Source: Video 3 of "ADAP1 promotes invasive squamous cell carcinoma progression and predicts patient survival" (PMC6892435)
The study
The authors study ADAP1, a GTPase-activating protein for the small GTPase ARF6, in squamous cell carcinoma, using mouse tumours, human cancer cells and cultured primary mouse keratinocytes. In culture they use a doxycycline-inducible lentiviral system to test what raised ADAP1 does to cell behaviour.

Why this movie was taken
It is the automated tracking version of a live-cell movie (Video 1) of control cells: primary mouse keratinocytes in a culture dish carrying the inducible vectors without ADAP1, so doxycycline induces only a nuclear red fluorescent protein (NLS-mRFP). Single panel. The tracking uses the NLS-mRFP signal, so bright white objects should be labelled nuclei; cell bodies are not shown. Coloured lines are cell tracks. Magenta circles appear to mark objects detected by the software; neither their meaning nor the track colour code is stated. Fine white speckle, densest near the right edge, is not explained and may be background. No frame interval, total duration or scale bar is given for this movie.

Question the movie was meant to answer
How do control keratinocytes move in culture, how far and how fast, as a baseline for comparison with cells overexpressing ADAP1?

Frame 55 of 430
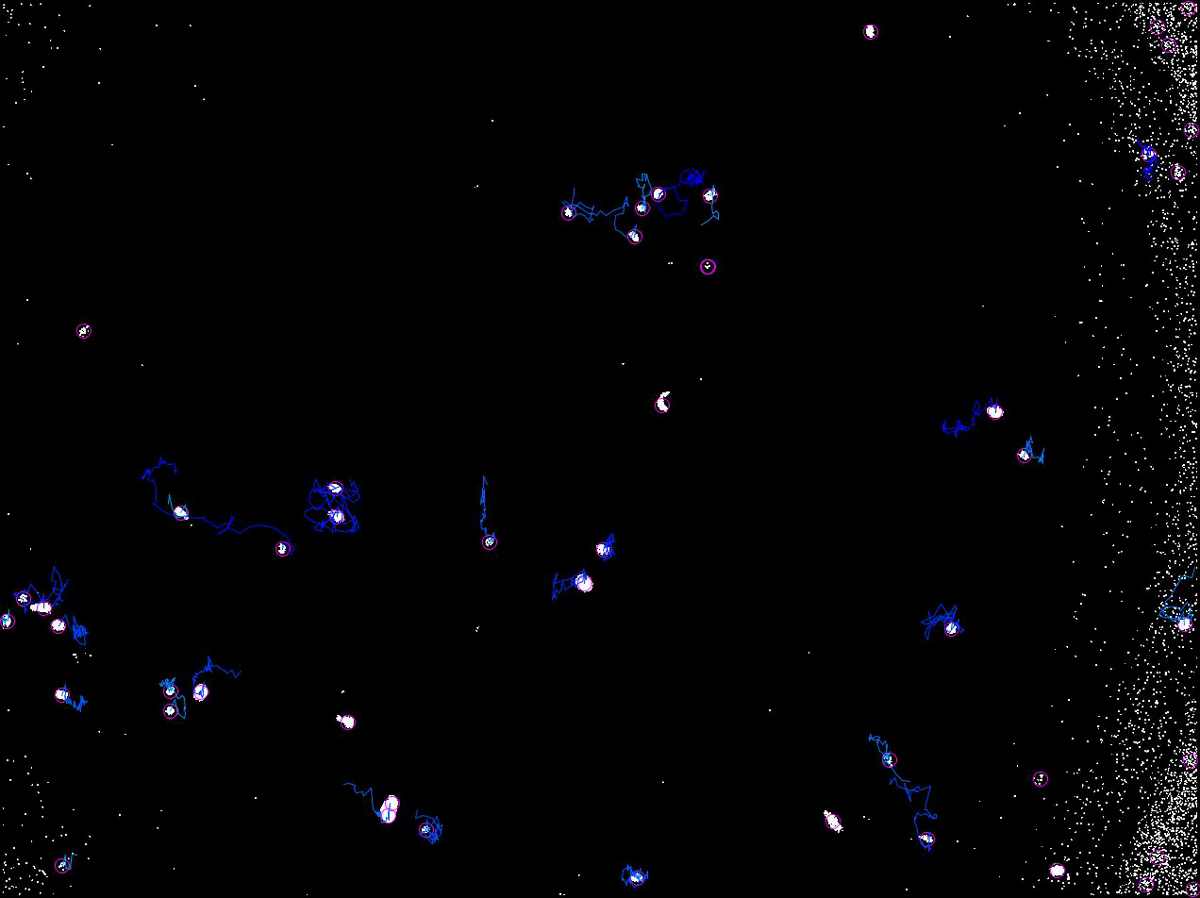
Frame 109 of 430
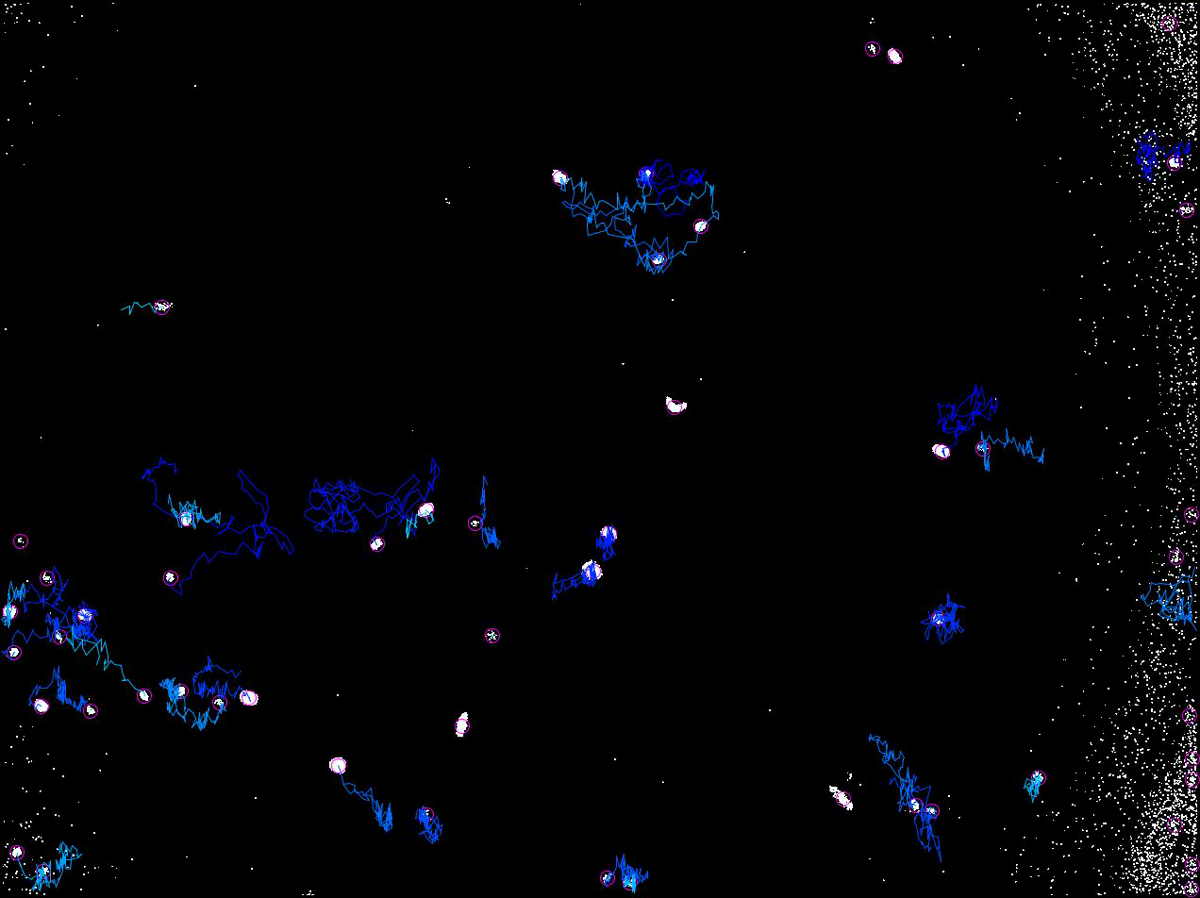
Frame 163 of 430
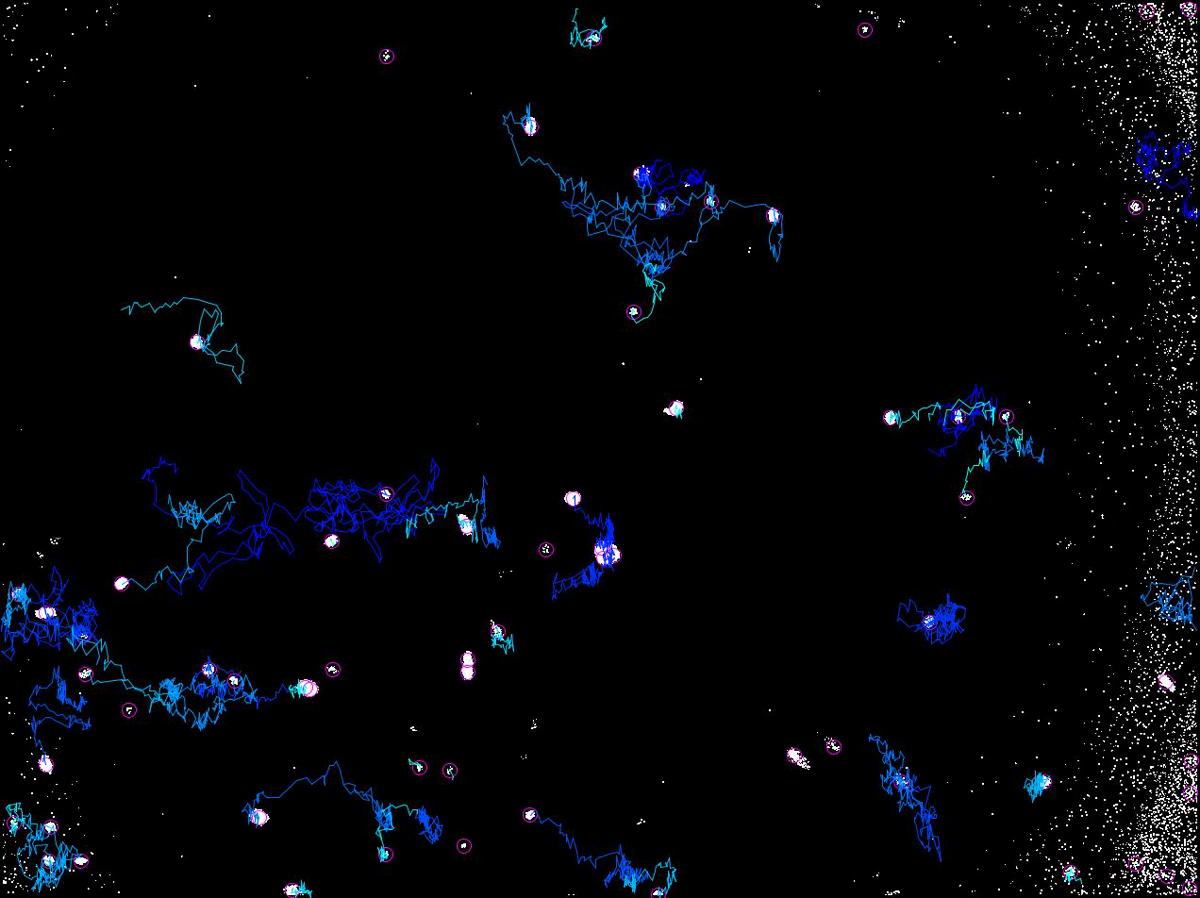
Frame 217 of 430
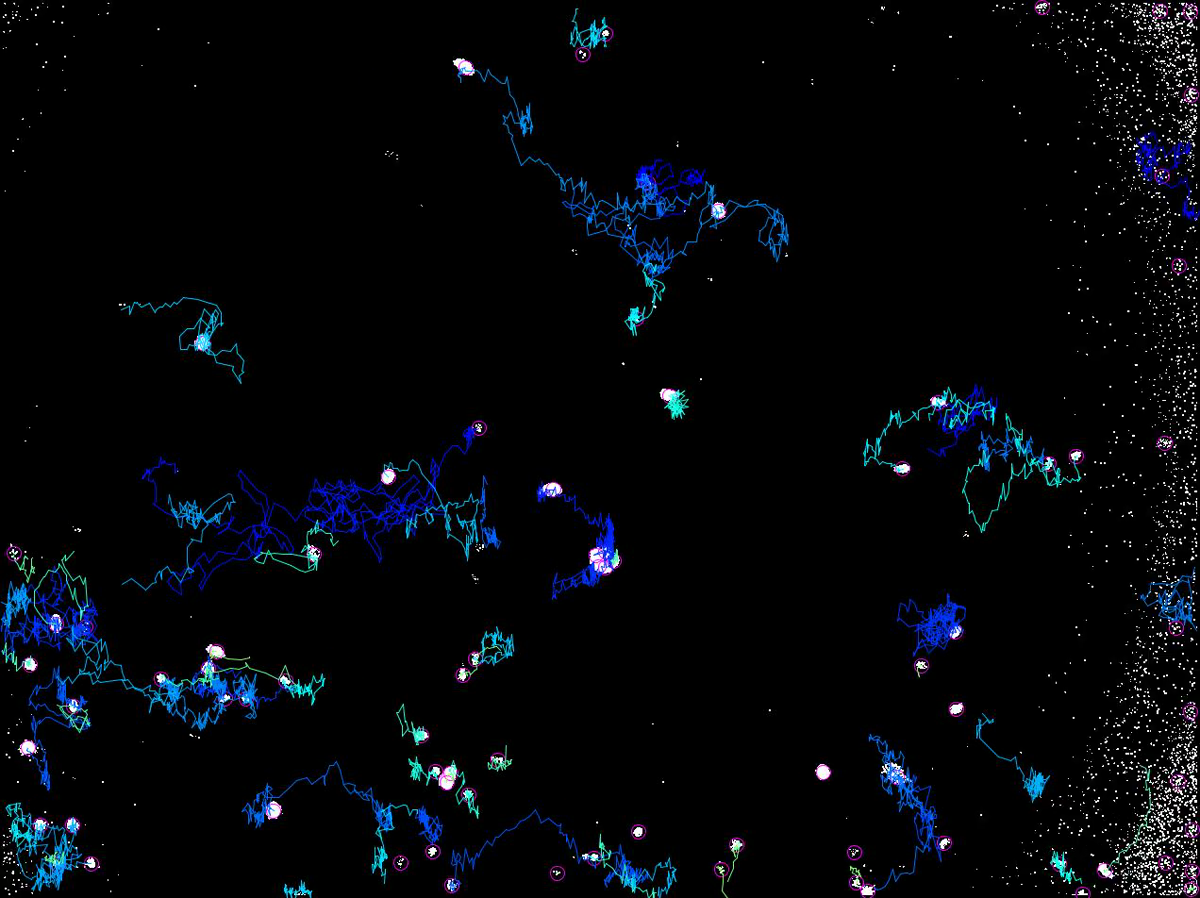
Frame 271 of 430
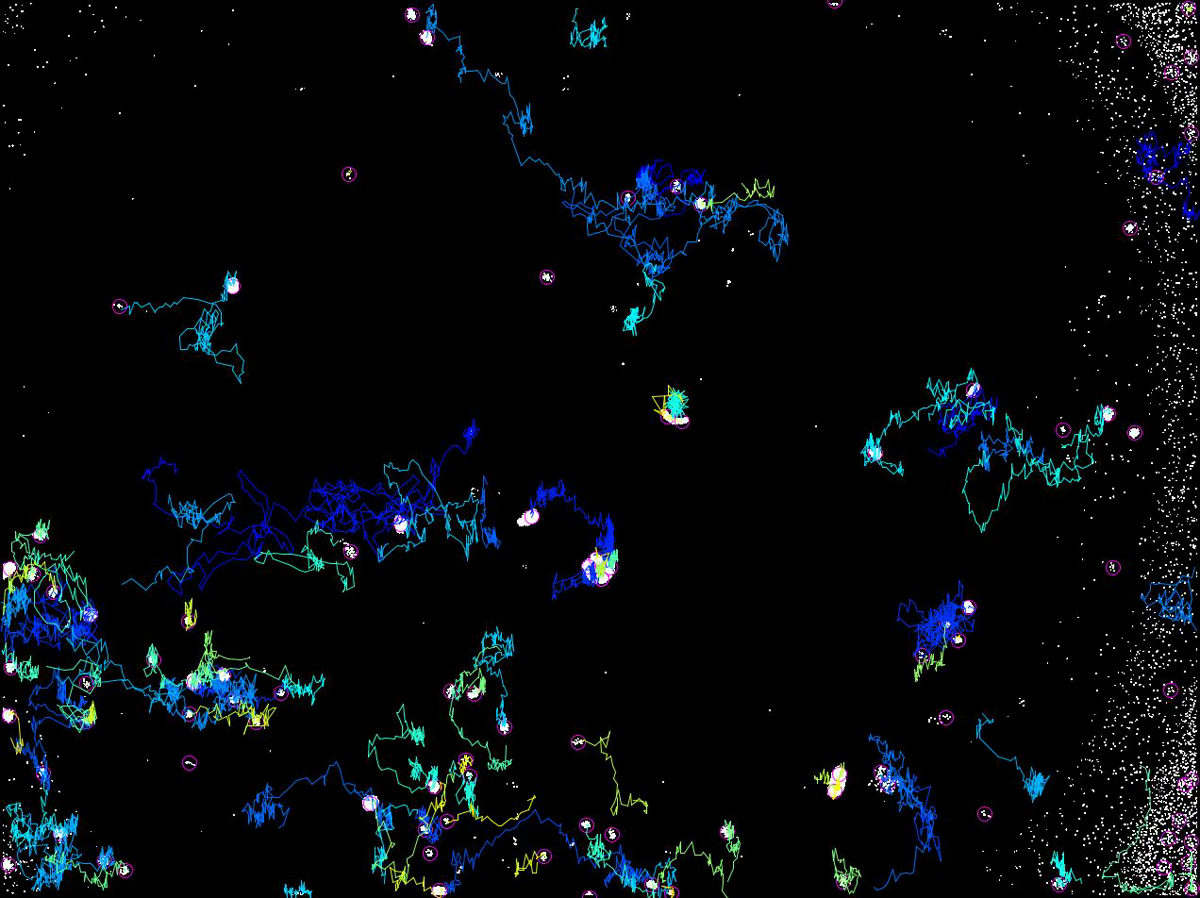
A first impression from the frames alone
Crescent nucleus in a round, vacuole-bearing, immobile cell: possible cell-in-cell structure. Seen: this signal is a curved crescent in about frames 25-135, becomes more compact around 148-163, and later appears patchy or split (about 258 onward) while staying in place. The notes report from the raw recording a round, unspread body with vacuole-like contents. Established: a host cell that has engulfed another cell, or that holds a large vacuole, often has its nucleus pressed into a crescent. Most cells here are unlabelled, so an engulfed cell would look like a vacuole. Inference: this may be a cell-in-cell (entotic) structure. Macropinocytic vacuolation or slow degeneration are alternatives. Vacuolation matters here because ARF6 and Rac control membrane traffic and macropinocytosis, so the control rate should be known before vacuoles are attributed to ADAP1.

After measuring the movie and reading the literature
A round skin cell swells with giant vacuoles
One rounded mouse skin cell stays in place for 36 hours and nearly doubles its width as large clear spaces appear inside it and squeeze its nucleus; five other cells in the two raw movies hold similar spaces, and no cell was seen being swallowed, although the start was visible in only one of the six.

Two limits come first. The tests that would separate vacuole from engulfed cell (membrane dye, DNA stain, dextran) cannot be run on these files, and the cell is already structured at frame 1, so its origin is unseen.

The crescent is real. In the tracking movie the object is curved in sampled frames 25-148, and the raw control movie shows the same red crescent in a round, unspread cell. Positions agree within about 6 pixels, so thresholding did not create it. The 'split' at frame 258 is one continuous arc in the raw image.

The raw movie adds that the cell swells. Its outer diameter stays at 40-42 µm for about 8 h and rises to 70-74 µm by the end, five- to six-fold in volume if spherical. Its centre hardly moves (SD 4-8 µm), while the nucleus once swings about 300 degrees in roughly 3 h. From about frame 288 the nucleus is a bar between clear chambers with septa that rearrange. The reporter stays nuclear, so the cell appears alive.

That late anatomy fits vacuoles, not an inner cell. I followed six vacuolated cells, three per raw movie. Onset was visible in one: a binucleate ADAP1-condition cell gained small vacuoles, one of which grew from about 31 to 82 µm and pushed the nuclei aside, with no entry seen at 20-frame sampling. Five of six showed several chambers or septa. Three were in the control field, so ADAP1 is not required; rates were not measured.

Giant vacuolation from the start is about 70% likely for this cell. An engulfed cell at the outset is about 22%: a granular ringed inner body is visible at frames 60-125 and breaks up near 128-134, and an unlabelled inner nucleus would not show. My texture test did not decide; its early values were equally similar at all lags, which does not help my reading. A macropinocytic source is inference only.

The source paper uses these movies for velocity. Figs 2 and 3, the searched text and the review history do not show such cells. The nearest opened paper is PMC11542918, giant vacuoles in detached MCF-10A cells after actin disruption. Senescent engulfing cells also keep empty vacuoles (PMC10669708). What remains new is one detailed inhibitor-free case in a primary mouse keratinocyte. Interest is modest.

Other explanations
(a) Cell-in-cell at the start, inner cell digested, vacuole then swells: about 22%. For: ringed granular inner body with the nucleus draped round it at frames 60-125, broken up at about 128-134 while the cell swells; empty vacuoles after engulfment are described. Against: no entry or second nucleus seen (an unlabelled inner nucleus would not show), interior looks different between consecutive early frames, concentric rings in a sphere may be optical. PMC10669708 reports vacuoles that persist 12-15 h and then shrink; here growth lasts about 28 h.
(b) Living inner cell throughout: under 3%; late compartments are multiple and clear.
(c) Degeneration or passive swelling as sole cause: about 5%; NLS-mRFP stays nuclear and the outline intact to the end. A slow methuosis-like course is not excluded, since the movie ends first.
(d) Threshold, focus or overlay artefact: under 2%; raw overlay agrees.
(e) ADAP1 effect: not needed, 3 of the 6 followed cells are in the control field; rates not measured.

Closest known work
NEAREST: PMC11542918 (opened by keyword): giant unilocular vacuole in matrix-detached MCF-10A cells; vacuoles coalesce to fill most of the cell; survival. Same: rounded unattached epithelial cell, large vacuoles, survival. Differs: needs actin depolymerization, human mammary line; here no inhibitor is stated, the target stays multi-chambered rather than unilocular, and vacuoles also occur in spread cells. Left as new: only the occurrence without inhibitor in primary mouse keratinocytes, one rounded cell in detail.
PMC10669708 (opened by keyword): senescent MCF7 cells engulf neighbours and keep an empty-looking giant vacuole. Same: large empty vacuole. Differs: engulfment seen, drug-treated, vacuole shrinks.
PMC7948989 (opened by keyword): LY6D-driven macropinocytic vacuoles in senescent cells; different cells, and no marker here.
PMC4649843 (opened by keyword): senescent human keratinocytes and autophagy; passages returned did not show this geometry.
PMC10907354, PMC7563411 (abstracts only): entosis, crescent host nucleus; same nuclear shape, inner cell not shown here.
PMC4329815 (abstract only): methuosis and macropinosome swelling.

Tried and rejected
Rotation- and shift-tolerant correlation of inner texture at lags 1, 3 and 12, meant to test for a persistent inner body: medians 0.49-0.79, and early frames 1-60 keep the same value at all lags (0.57, 0.58, 0.56), which does not support my visual impression that the early interior is remade every frame; no positive control, so not used either way. First nuclear-angle unwrap failed on missing values and was redone. Red area rises over the first 20 h and then falls, but the induced reporter brightens, the threshold is fixed and the nucleus turns, so it is not evidence of nuclear growth. Vacuolation with versus without ADAP1 not compared: one field each, different density. Dimensions near frames 337-350 rejected as mis-segmentation. Hough fit at Video 2 frame 220 landed off the vacuole.

